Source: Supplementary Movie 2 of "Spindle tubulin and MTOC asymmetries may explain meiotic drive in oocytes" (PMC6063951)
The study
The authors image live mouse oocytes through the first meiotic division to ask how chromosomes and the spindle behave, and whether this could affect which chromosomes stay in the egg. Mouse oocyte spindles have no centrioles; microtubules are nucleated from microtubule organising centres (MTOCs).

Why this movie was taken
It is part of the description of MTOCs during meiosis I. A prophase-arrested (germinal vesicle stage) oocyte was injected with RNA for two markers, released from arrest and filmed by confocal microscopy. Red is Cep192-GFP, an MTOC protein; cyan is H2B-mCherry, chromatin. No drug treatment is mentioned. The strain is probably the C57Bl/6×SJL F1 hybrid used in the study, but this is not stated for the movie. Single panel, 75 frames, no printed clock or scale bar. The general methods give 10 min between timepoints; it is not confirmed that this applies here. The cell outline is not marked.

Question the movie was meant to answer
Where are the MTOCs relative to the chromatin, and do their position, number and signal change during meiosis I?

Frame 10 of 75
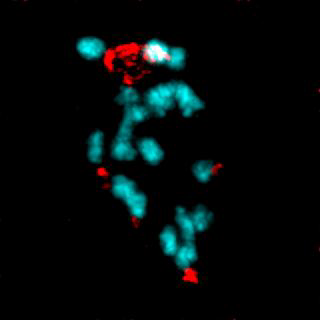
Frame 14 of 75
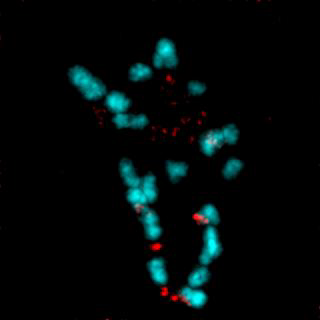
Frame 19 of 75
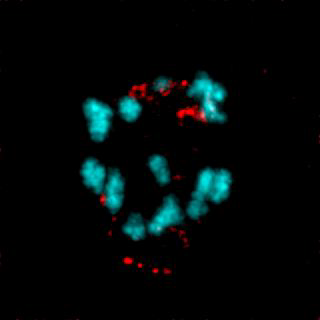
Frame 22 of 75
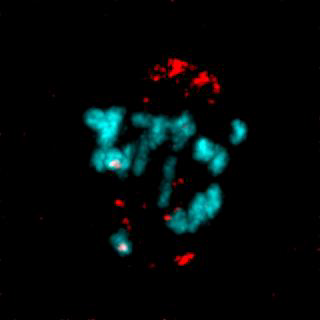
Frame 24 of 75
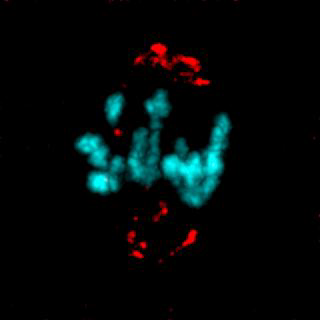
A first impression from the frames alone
Bivalents split into two territories, one wrapped around the large MTOC before it breaks up. At frame 8 the large MTOC is largely clear of chromatin, but by frames 10 to 11 several bivalents flank it and some lie on its outer side, away from the other chromosomes. It then breaks up inside this halo. At frames 13 to 15 the chromosomes form an upper ring around the Cep192 specks and a narrow lower loop, and at frame 17 a gap separates the two groups. Bivalents nearest the old cap are also among the last to enter the band (frames 22 to 24). A single ball with chromosomes on its surface would not readily place bivalents behind the dominant MTOC. Inference: the MTOC may briefly organise its own aster that captures nearby bivalents, giving them a different attachment history. Projection could place bivalents in front of or behind the MTOC in depth.

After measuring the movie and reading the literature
Chromosomes briefly surround the egg's biggest spindle organiser
In one filmed mouse egg, soon after the nucleus opens, a few chromosome pairs appear to pass to the outer side of the largest microtubule-organising body as it breaks up, but tests did not show a separate or lasting group, nor that these chromosomes line up last.

The tests the claim most needs could not be run: no depth, microtubule or kinetochore data, and bivalents cannot be followed reliably at 10-min intervals. Three tests that could be run did not support it. The two groups are not separated by more than chance on a single elongated shell. The number of bivalents near the large MTOC is not above chance, and their enclosure of it is at most suggestive at frames 11-13. Outlying chromatin is mainly on the far side at frames 22-23 and on the cap side only at frames 24-25.

What is seen is narrower. After nuclear envelope breakdown the chromatin of this one oocyte first lies wholly on one side of the Cep192 cap. Bivalent objects beyond the cap's centroid then number 0, 1, 2, 3 and 4 at frames 8-12, and chromatin beyond its outer edge rises from 0 to 0.14 by frame 11, whichever thresholds are used. The cap is still one body then, so a cap simply resting on the surface of a chromosome ball does not describe these frames. Between frames 11 and 15 Cep192 area falls about fourfold, then recovers. The later rise in outer chromatin may be Cep192 retreating.

Two readings remain. In one, a single microtubule mass elongates with bivalents over its surface and the MTOC disperses inside its tip; this fits the statistics and the surface congression described in PMC12457643. In the other, the large MTOC briefly organises nearby bivalents, as the first reader proposed. PMC4501430 makes that plausible, with local nucleation from unfragmented MTOCs and transient monopolar spindles when fragmentation is late. A second oocyte, printed in Fig. 6c, shows at 1:00 two bivalent groups near two MTOCs, joined by a thin strand; I judged it by eye. The gap test would miss a good share of such bridged layouts, so its negative result is not decisive. Tilt in depth could add to the effect.

The other two movies do not cover this stage. The source paper prints these frames in Fig. 6e, and its Fig. 7 draws early MTOCs at the outside of a round spindle; the text read does not describe bivalents relative to MTOCs. Chromosomes behind poles congress later in human mitosis, but nothing here shows that for these bivalents. The useful check is the original z-stacks of the Fig. 6c,d oocytes (n = 9): count bivalents beyond each MTOC in 3D against its size. As it stands this is a modest observation in one oocyte.

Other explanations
1) The reader's local aster: a large, incompletely fragmented MTOC briefly organises nearby bivalents (about 35%). For: bivalents beyond an intact cap at f9-11; suggestive enclosure at f11-13; the Fig. 6c oocyte; PMC4501430 reports local nucleation at unfragmented MTOCs, transient monopolar spindles in controls with delayed fragmentation, and transiently asymmetric control spindles. Against: local number and axial gap are not beyond a random shell; no microtubule label.
2) Projection or tilt putting depth-separated bivalents apparently beyond the MTOC (about 13%). For: a white overlapping bivalent at f10, no depth data. Against: progressive rise over f9-13 and bivalents on several sides at f11-12.
3) Splice or segmentation artefact (about 2%): frames continuous, threshold-robust. Display scaling could still hide dim Cep192, so part of the 'breakup' may be dimming.

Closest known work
Nearest: PMC4501430 (opened). Same: Cep192 and H2B in mouse oocytes, post-NEBD fragmentation, local nucleation at unfragmented MTOCs, transient monopolar or asymmetric spindles, delayed congression when fragmentation is blocked. Differs: chromosomes clumped at the ends of microtubules from a monopole; congression compared between oocytes. Left as new: only the placing of a few bivalents beyond a dominant MTOC in an oocyte with no reported drug, from one movie.
PMC12457643 (opened): congression along a spherical spindle's surface; inner and outer equator differ; not MTOC side.
PMC5797964 (opened): chromosomes scattered pole to pole with HSET overexpression; control chromosomes in a microtubule ball at 1.5 h.
PMC9300461 (opened): human mitotic chromosomes behind poles congress later and mis-segregate more; different cell type, with centrosomes.
PMC9101661 (search result only): review of polar chromosomes.

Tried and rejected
Two-territory gap test: no excess, controls in a check. Enclosure and local-count test against a random shell: count no excess, enclosure suggestive only. Automatic tracking f10-26: too many swaps, so 'early territory predicts alignment time' could not be tested. First outer-edge measure hopped between Cep192 specks after f12; replaced by a check. Principal-axis splits after f19 rotate with the band; discarded. Cannot be run here: 3D position, kinetochore attachment, microtubule imaging, counts over the paper's nine oocytes.

